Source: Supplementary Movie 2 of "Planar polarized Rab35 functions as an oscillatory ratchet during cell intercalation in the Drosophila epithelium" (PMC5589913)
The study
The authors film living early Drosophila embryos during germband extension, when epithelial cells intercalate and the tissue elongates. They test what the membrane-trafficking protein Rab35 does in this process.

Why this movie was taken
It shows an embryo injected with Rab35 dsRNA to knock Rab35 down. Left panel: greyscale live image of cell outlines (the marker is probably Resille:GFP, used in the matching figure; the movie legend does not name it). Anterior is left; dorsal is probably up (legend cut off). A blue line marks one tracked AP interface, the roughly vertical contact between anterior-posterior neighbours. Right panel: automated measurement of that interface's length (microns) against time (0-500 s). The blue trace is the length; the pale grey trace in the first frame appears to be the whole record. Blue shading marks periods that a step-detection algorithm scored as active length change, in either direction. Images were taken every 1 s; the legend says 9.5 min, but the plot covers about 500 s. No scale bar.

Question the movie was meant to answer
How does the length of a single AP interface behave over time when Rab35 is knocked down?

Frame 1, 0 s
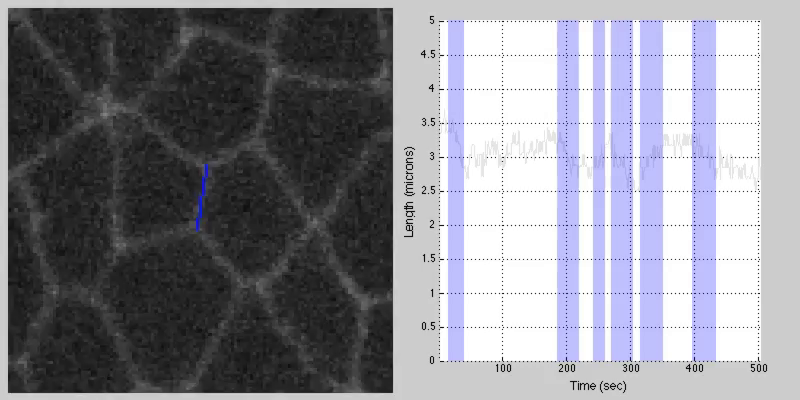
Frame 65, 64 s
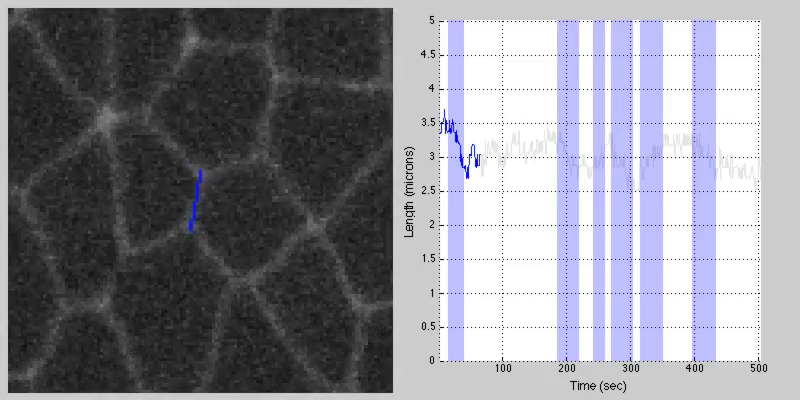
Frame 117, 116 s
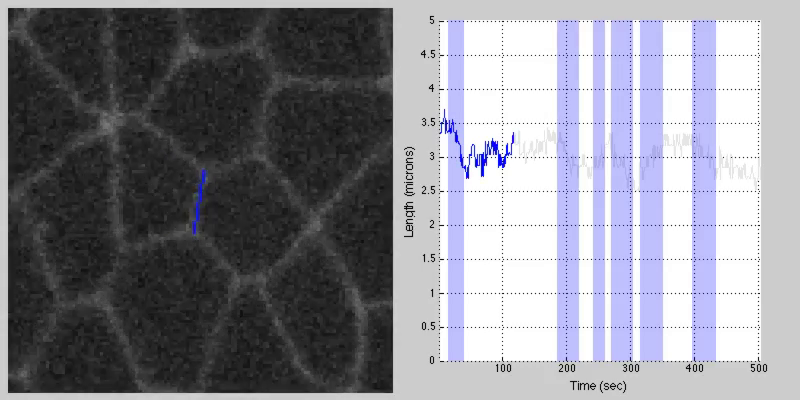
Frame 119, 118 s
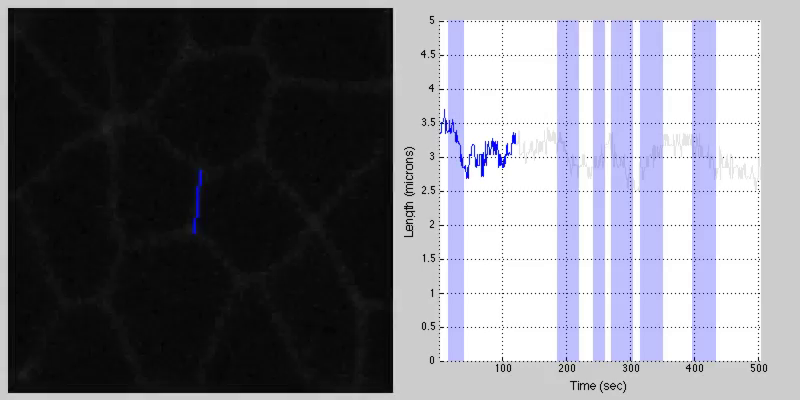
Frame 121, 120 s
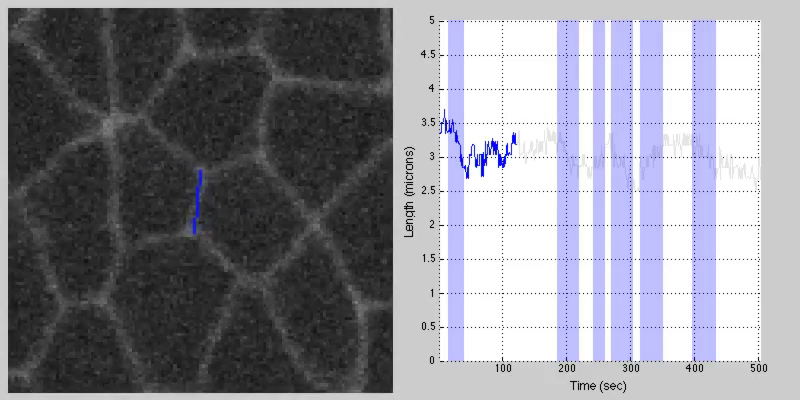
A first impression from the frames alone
A neighbouring AP interface of the same cell shortens by roughly 2 µm and keeps it, while the tracked interface keeps reversing. Frames: scaled by eye to the tracked line, this unmeasured interface shortens from about 7.2 µm at 0 s to about 6 µm near 185 s, 5.5 µm near 285-342 s and 5 µm at 500 s (each about ±0.3 µm). No large reversal is visible in the sampled frames. Its ventral vertex moves dorsally and does most of the shortening, which turns the ventral edge of the anterior cell from slanted to nearly parallel to the body axis. The earlier notes missed this. Inference: lasting shortening of an AP-oriented contact is possible in this knockdown embryo, so the tracked contact's failure may be local. Possible causes are partial knockdown, unequal myosin, a long contact behaving differently from a short one, or the crowded vertex pulling on it. It also means choosing one contact could overstate the ratchet defect.

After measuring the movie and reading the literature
A neighbouring cell contact shrinks and stays short
In a fly embryo injected to deplete Rab35, one unmeasured cell contact beside the one the authors followed lost about 2 of its 6.6 micrometres over eight minutes without a large rebound, which fits the spread of behaviour the paper already plots.

During germband extension, vertical (AP) contacts shorten so that cells can change neighbours. The source paper argues that Rab35 acts as a ratchet: without it, contacts contract and then spring back. Movie 2 illustrates this with one contact. The first reader noticed that the next AP contact forward, on the same cell, seemed to shorten and stay short.

It does. Tracking all 501 frames reproduced the authors' own length for the blue-line contact (correlation 0.91), and the published step rule, rebuilt from Methods, recovered the movie's blue bands. The neighbouring contact falls from about 6.6 to 4.7 µm. Its largest rebound is 0.28 µm, against 0.56 µm in the tracked contact, and 0 of its 4 contractile steps is followed by a lengthening step. Smoothing and focus do not explain this; uniform tissue strain predicts only 0.33 µm.

The claim is narrow: 1 of 3 fully visible AP contacts, in one embryo. All three ended shorter, including the tracked one (-0.62 µm). The ventral vertex does not do most of the work, since the two ends contribute about equally, 1.15 and 1.04 µm.

The cause is untested. I first thought that the end vertices slid, passing length to contacts above and below, as known in wild-type embryos (PMC6037471). The conservation test largely went against this. The ventral neighbour gains 0.71 µm, but the pair together still loses 1.20 µm. The dorsal neighbour's gain cannot be used, because the frame cuts that contact throughout. The crowded dorsal vertex also opens, giving a new contact of 0.8-1.0 µm, but after about half the shortening.

The simplest reading is ordinary spread. Fig. 3e plots reversal fractions for each knockdown junction, with a median near 0.56 and an outlier at 0. At that median, no reversal in four steps has a probability of about 0.04; for a contact chosen as the most shortened of 31, this is not surprising. Fig. 7e shows that myosin polarity is reduced, not abolished, in Rab35 shRNA embryos. Depletion in this embryo is unknown.

So the reader's inference holds in part: lasting shortening is possible in this injected embryo. The suggestion that choosing one contact overstates the defect applies to the movie, not to the statistics from 340 junctions. Other movies cannot test it. What would help is summed lengths of contacts, uncut by the frame, in control and verified knockdown embryos.

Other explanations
1. Vertex sliding that passes length to contacts in line (about 0.3 as a partial contributor). The test, conservation of summed length, largely went against it. 12/17 gains 0.71 µm, mainly after 300 s as the ventral end moves. But 9/12 + 12/17 still loses 1.20 µm (9.33 to 8.16). The dorsal neighbour 3/4 appears to gain 0.97 µm, but the frame cuts it at y=0 throughout, so its apparent gain merely repeats the movement of the dorsal vertex; the near-constant three-contact sum (net -0.23 µm) is therefore not evidence. Only 1 of 4 neighbours sharing an end grew over 0.3 µm; 8/12 and 9/17 changed by -0.13 and -0.11 µm. For the tracked contact 0 of 4 grew.

2. Opening of the crowded dorsal vertex (0.3 as a contributor). For: a new 4/9 contact reaches 0.8-1.0 µm by 400 s and is visible by eye. Against: about half the shortening precedes it.

3. Tissue narrowing or drift (0.1 as the main cause). Affine fit predicts -0.33 of about -2 µm.

4. Vertex misplacement or focus (under 0.05): a check argues against.

5. Apical shrinkage of the cell: small; area 21.9 to 20.4 µm².

6. Long contacts behave differently: cannot tell. 12/13 (5.9 µm) shortened but reversed.

7. Locally unequal myosin: not testable here.

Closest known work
PMC5589913 (source, opened): nearest. Same: knockdown AP contacts, and a per-junction spread that includes non-reversing ones. Differs: follows other contacts. Left as new: only that one such contact sits beside the one shown in Movie 2.

PMC6037471 (opened; Vanderleest 2018): in germband embryos, vertices of shortening contacts slide independently and adjacent contacts lengthen, conserving total length. Same: the two ends move mainly at different times. Differs: wild-type and chlorpromazine embryos, no Rab35 knockdown in the passages read, and conservation that I do not find here.

PMC4775222 (not opened; abstract only): new contacts elongate from multicellular vertices in pulses; resembles the 4/9 opening.

PMC6291457 and PMC8061695 (not opened; abstracts only): junction length control and mechanical ratchets, as background.

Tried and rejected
My first draft explained the shortening by vertex sliding with in-line compensation. The conservation test largely failed and half the support proved to be a frame-edge effect, so I demoted it. Other neighbours of six shortening contacts show no consistent compensation: number grown over 0.3 µm is 1/4, 0/4, 2/4, 1/3, 1/4 and 1/4. Summing 9/12 + 12/17 + 4/9 also dips, from about 9.3 to 8.0 µm near 165 s, before recovering to about 9.0 (a check plot). Rejected: repeated frames, focus change, smoothing choice, uniform strain. Rejected the claim that the ventral vertex does most. First segmentation returned no output; redone in a check. Movies 1 and 3 were viewed, not segmented. Literature searches: checks.

